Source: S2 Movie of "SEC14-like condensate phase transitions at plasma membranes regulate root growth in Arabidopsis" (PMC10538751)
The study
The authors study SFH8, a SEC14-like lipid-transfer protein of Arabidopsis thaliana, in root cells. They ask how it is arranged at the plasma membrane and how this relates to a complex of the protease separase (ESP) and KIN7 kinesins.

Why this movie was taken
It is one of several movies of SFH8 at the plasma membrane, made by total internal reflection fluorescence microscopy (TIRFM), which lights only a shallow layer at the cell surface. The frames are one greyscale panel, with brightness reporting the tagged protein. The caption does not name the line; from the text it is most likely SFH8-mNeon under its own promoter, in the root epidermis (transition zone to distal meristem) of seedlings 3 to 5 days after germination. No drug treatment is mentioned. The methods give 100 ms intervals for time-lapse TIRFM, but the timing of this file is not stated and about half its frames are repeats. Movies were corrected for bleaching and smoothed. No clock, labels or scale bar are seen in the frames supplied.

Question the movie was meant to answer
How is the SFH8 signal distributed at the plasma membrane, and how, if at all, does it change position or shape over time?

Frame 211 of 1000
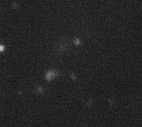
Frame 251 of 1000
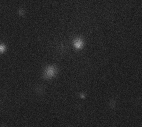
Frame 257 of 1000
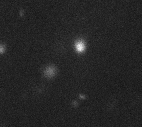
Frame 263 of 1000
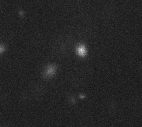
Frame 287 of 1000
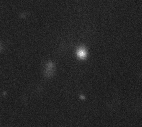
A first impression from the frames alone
Two SFH8 travellers seem to use the same route in the same direction, hundreds of frames apart and at very different speeds. Seen: a faint spot present near frame 200 beside the formerly tailed assembly moves down and to the right through frames 211 and 229, then parks by about 251. In the second half, the traveller that leaves the diffuse patch near 590 passes the central short body, and the spot beyond it keeps creeping from about 742 to 999. By eye on the contact sheets, the later path nearly overlays the first part of the earlier one, in the same direction. The earlier spot covers that stretch in tens of frames and the later one takes over two hundred. Inference: reuse of a route suggests a lasting track or corridor (cytoskeleton, wall groove or membrane domain border) rather than free diffusion, and the speed difference argues against one motor running at a fixed speed. The notes treat the two travellers separately and never compare their paths. Caveats: the recording may be joined at 501, and the second traveller is very dim around 715-725.

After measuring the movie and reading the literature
Membrane clusters move along one shared axis
Two protein clusters at a root cell membrane do follow nearly the same short path at about ten-fold different speeds, but this is weak evidence for a reused track, because in the second half of the movie 14 of 18 moving tracks lie along one diagonal, in both senses.

What failed comes first. The common axis is not established in the first half of the movie (8 of 18 moving tracks, p 0.22) or in another movie, and no test of its cause is possible from this file.

The first reader saw two SFH8 spots, far apart in time, take the same route. The pixels bear this out in part. In the first half a faint spot creeps beside the central assembly, then runs down and right at 0.55 px per file-frame and parks by about frame 249. In the second half another spot creeps along the same line at 0.058 px per frame. The later path lies a median 1.2 px from the earlier over about 12 px. The recording jumps at frame 501, but clipped images of the two sides register at zero shift. It is not shown that the second spot is the one that left the diffuse patch, which is lost from about 711 to 727.

Is this a reused track? It is one pair. Rotating and shifting second-half tracks at random gives such an overlap in 4% of trials; keeping their directions and only shifting positions gives it in 20.5%. The coincidence is therefore partly accounted for by a wider pattern. In the second half 14 of 18 moving tracks lie within 30 degrees of the axis set by the others, against 6 expected; eight run up-left and six down-right. The pattern survives removal of any single track, of linking errors and of common motion, and has the same angle in each third of the field. By time block only the last quarter is significant alone.

The simplest reading is oriented movement, in both senses, during the second half. What orients it is untested: there is no microtubule, actin or KIN7 channel here, and one elongated body lies off the axis. The speed difference does not rule out a motor, since the slow spot alone varies three-fold.

The paper captions this movie "diffusive clusters following nondirectional tracks". That fits the lack of a preferred sense, but not the second-half axis. Figs 3 and 4 and S4, S5 and S9 Figs plot no directions and compare no paths. The reviewer response shows one cluster with directional motion and proposes entrapment on microtubules, so guided motion of single clusters is already acknowledged. Of the other movies, S3 spots hardly move and S1 holds one spot.

Verdict: the shared path is real over a short stretch but weakly diagnostic. The second-half axis is the more useful finding, from one field, and needs more roots and marker lines.

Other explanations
1. One persistent track reused by two clusters (first reader): 20%. For: 1 pair about 1 px apart with the same sense, and another spot in the lower lane in frames 1-61. Against: 20.5% chance overlap once directions are kept; gap at 711-727.

2. Drift, stage jitter or tissue shear along one axis: 5%. Opposite senses at once and an unchanged ratio after common-mode removal argue against.

3. Isotropic diffusion: 10% for the second half (p 0.0005-0.001, but 18 moving tracks in one field that may not be fully independent). For the first half it is not excluded.

4. Other (5%). Separately, that the spots are vesicles or bodies just beneath the membrane is not excluded and could hold together with the shared axis. The paper finds no colocalization of cytoplasmic puncta with several markers, but that is not this movie.

Speed difference against one motor: not diagnostic; traveller 2 alone varies three-fold.

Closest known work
Nearest: PMC10538751 and its reviewer response (opened). Same protein; directional or hop motion of single clusters near filaments. Left as new: an orientation shared by many clusters, two-way, in a movie captioned nondirectional.
PMC6601011 (opened at passages): protein clusters tracked by TIRF; cytoskeleton and wall affect diffusion; no directional anisotropy in passages read.
PMC9127874 (opened at passages): Flot1 and HIR1 trajectories by VA-TIRFM; no shared axis in passages read.
PMC6161165 (opened at passages): tracking of cellulose synthase complexes relative to microtubules; a guided-particle system with a different protein.
PMC8750215 (abstract only): states the hypothesis that microtubules are barriers to lateral diffusion of membrane proteins.
PMC10656550 (abstract only): CesA compartments associated with cortical microtubules.

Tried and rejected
Second half as a mirrored, rotated or copied first half: rejected. Unclipped cross-correlation across the splice gave 20-30 px shifts and was replaced by clipped-contrast registration. My first lane-overlap null could only return same-direction hits, and its result (3 observed, 2.8 expected) was discarded and redone. S1 as a crop of S2: best r 0.52, no clear match. Drift rejected. Automatic linking joins distinct spots in places (h1 tracks 1-249 and 239-367), so the axis was repeated on link-error-free pieces. My first version claimed the axis for the whole field and movie; narrowed to the second half because the first fails leave-one-out and block tests.

